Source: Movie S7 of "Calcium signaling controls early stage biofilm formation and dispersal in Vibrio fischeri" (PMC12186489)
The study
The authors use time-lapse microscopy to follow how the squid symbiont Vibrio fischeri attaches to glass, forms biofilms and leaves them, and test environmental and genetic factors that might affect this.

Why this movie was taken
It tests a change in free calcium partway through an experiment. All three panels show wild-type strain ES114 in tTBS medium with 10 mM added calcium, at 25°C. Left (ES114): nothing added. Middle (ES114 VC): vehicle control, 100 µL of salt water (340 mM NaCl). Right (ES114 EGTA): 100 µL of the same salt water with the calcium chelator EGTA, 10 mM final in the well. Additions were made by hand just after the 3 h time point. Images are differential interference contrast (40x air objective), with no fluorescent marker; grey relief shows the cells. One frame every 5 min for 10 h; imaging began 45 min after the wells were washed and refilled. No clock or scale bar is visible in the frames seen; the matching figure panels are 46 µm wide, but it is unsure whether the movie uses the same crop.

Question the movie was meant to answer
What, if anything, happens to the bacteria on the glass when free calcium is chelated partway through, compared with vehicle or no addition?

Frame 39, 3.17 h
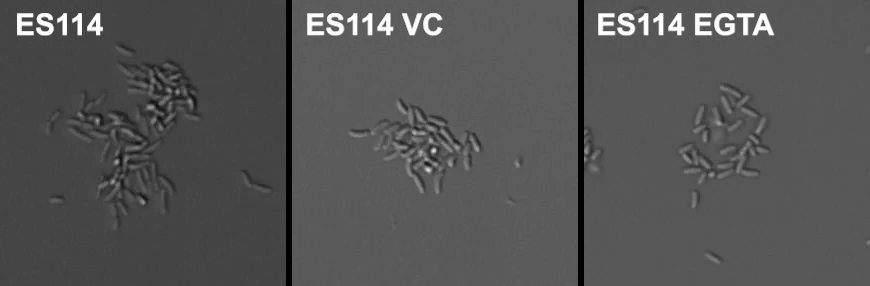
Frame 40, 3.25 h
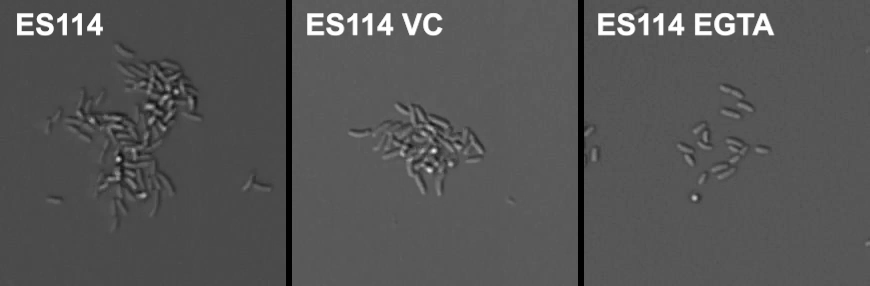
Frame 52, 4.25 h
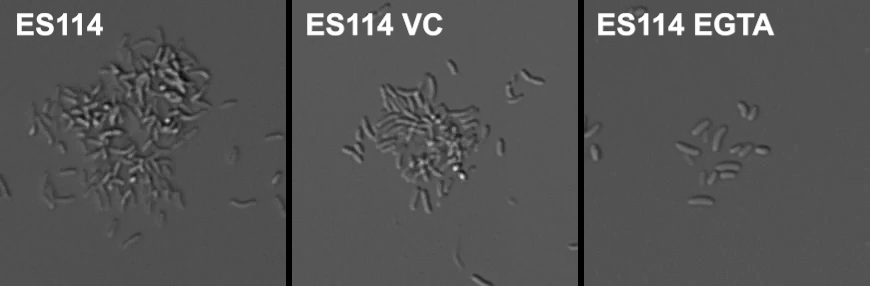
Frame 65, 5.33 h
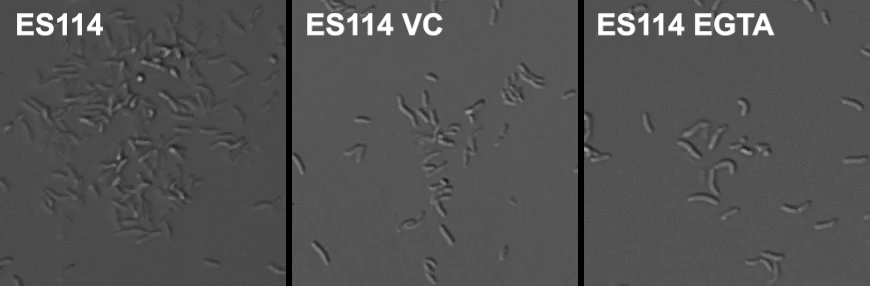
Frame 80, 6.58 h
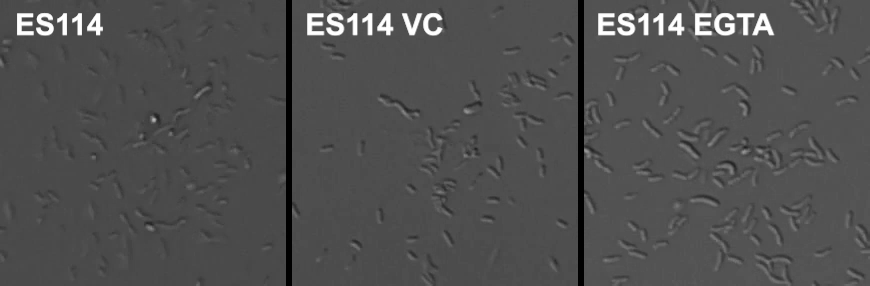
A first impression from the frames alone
A single cell seems to attach around EGTA addition, stands on end, lies down, grows without dividing and then never leaves. Frames show bare glass at this spot at 3.08 h, a rod at 3.17 h, a bright round profile at 3.25 h and a flat rod again by 3.42 h. A rod occupies the same spot in sampled frames to 10 h, longer by about 5.3-6 h and then no longer growing. The notes describe the round outlier and the later long rod separately; their positions suggest they are one cell. Inference: it either landed in chelated medium or was displaced from the colony and re-caught, then made a bond lasting nearly seven hours while most of its neighbours had lost theirs. That points to a second attachment mode, perhaps starting at one pole and later spreading along the cell, that does not need much free calcium.

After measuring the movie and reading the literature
Stray cell sticks to glass despite calcium removal
As calcium is removed, one bacterium appears beside a dissolving colony, is seen end-on, lies flat, lengthens slowly without dividing and stays put for nearly seven hours, but other cells also stay stuck, including a burst-looking one, so its long stay does not reveal a new way of attaching.

Untested first: there is no viability stain, calcium reading, contact imaging or second EGTA field. Cause and bond type are therefore open.

What is seen is one cell. As the chelated colony loosens, a rod appears on glass that was bare one frame earlier. Outside the colony there is no isolated cell in frames 36-38 and none in 40-47. The rod is on its side in frame 39, end-on in 40, tipped in 41 and flat in 42, with drift-corrected centres a few pixels apart. It is probably one cell pivoting near a pole, which five-minute sampling cannot prove. From frame 42 it never leaves. It lengthens from 25 to 37 px by about 5.8 h, slowly and without dividing, then shrinks by about 14% and stays fixed. The first reader's observation stands, with shrinkage added.

A second attachment mode does not follow. Of about 15 cells on the glass at frame 48, about seven others are still there late on. Three abruptly lose contrast, as bursting cells would, and the outline of one stays on the glass for hours. A long hold therefore needs neither a live cell nor a special bond. That the outlier itself failed is inferred, and its early growth shows that it was active when it stuck.

Two results go against my reading. First, another cell settles at frame 51, about an hour after EGTA, and stays to the end, so new lasting holds in chelated medium are real in 2 cells; an end-on phase is seen in one of them. Second, the link between ghosting and EGTA is weak: three large events in EGTA against none in eight other panels, but by a cut chosen afterwards, with near misses up to 95 px elsewhere, and with no excess at a looser cut.

Controls make low-calcium attachment look ordinary. Fixed objects occur in the vehicle and no-calcium panels, and Fig 5 shows some cells and a small cluster without added calcium.

The source reports dispersal, no new structures and normal bulk growth; Fig 7, the supplement text and the movie legends do not describe these cells. The nearest paper opened shows standing, lying and then permanently anchored V. cholerae. What remains new is one similar-looking V. fischeri cell around EGTA addition. A viability stain on leftover cells and faster imaging would decide.

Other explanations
1. A distinct low-calcium attachment mode starting at one pole (first reader): about 12%. For: 2 cells took lasting positions at or after EGTA (frames 39-42 and 51), the second about an hour later; small objects also become fixed after frame 80 in the EGTA panel. Against: an end-on phase was seen for only 1 of these 2; the no-calcium wells also show some cells on the glass and a small cluster at 3-4 h in Fig 5, so attachment at low calcium may be ordinary; long hold is also shown by a ghost.
2. Contact made before chelation took full effect, ordinary adhesion: about 20%, overlapping with the best explanation. It fits the outlier (first seen in frame 39, as the colony loosens) but not the frame-51 settler.
3. Different cells at frames 39, 40 and 42: 10-15% for identity. Against: centres, length and 0 other isolated cells.
4. Focus or registration artefact for the disc: under 5%; neighbours are sharp and flat in the same frame.
5. Late crowding or starvation: explains objects fixed after about frame 80 in EGTA, VC and no-calcium panels, not one fixed from frame 42.

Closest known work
Nearest opened: PMC8282333. V. cholerae cells tethered by MSHA pili stand (pole) or lie (body), and pilus anchoring ends in irreversible attachment. Same: standing and lying attachment in a Vibrio. Differs: labelled pili, seconds, no chelator. Left as new: only one V. fischeri cell doing something similar around EGTA addition, at 5-min sampling.
PMC12186489 (opened, source): same movie; dispersal reported, not this cell.
PMC5491521 (opened): adhesion turns irreversible within minutes through many tethers; other bacteria, no chelator.
PMC4287182 (opened): EDTA detaches and kills biofilm bacteria; other chelator and species, no such tracking in the passages read.
PMC5738893 (opened): single-cell classes of lysed, dead-unlysed and non-regrowing cells, under ampicillin.
PMC2581603 (abstract only): cation chelation by DNA lyses P. aeruginosa within minutes.
PMC8576532 (abstract only): calcium, CasA and cellulose in V. fischeri.

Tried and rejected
- My own earlier claim that all other long-stayers attached before EGTA: wrong. One arrives at frame 51.
- A unique permanent cell: rejected.
- Persistence only with EGTA: rejected; VC has many fixed objects, mostly from frame 63 on; no-calcium has small ones, the one fixed from frame 39 being a speck. Plain ES114 has little static area (438 px against 3,924), but poorer contrast makes that weak.
- Ghosting as an EGTA effect: not established; the large-event count favours it, the loose count does not. The detector also responds to crowding and cell movement.
- Tracking without drift correction failed. Onset frames in a check are upper limits for cells that grew.
- Scripts 16 and 28 stopped with errors; reruns 22 and 33 are used. Output of 22 was cut off in its last panel.

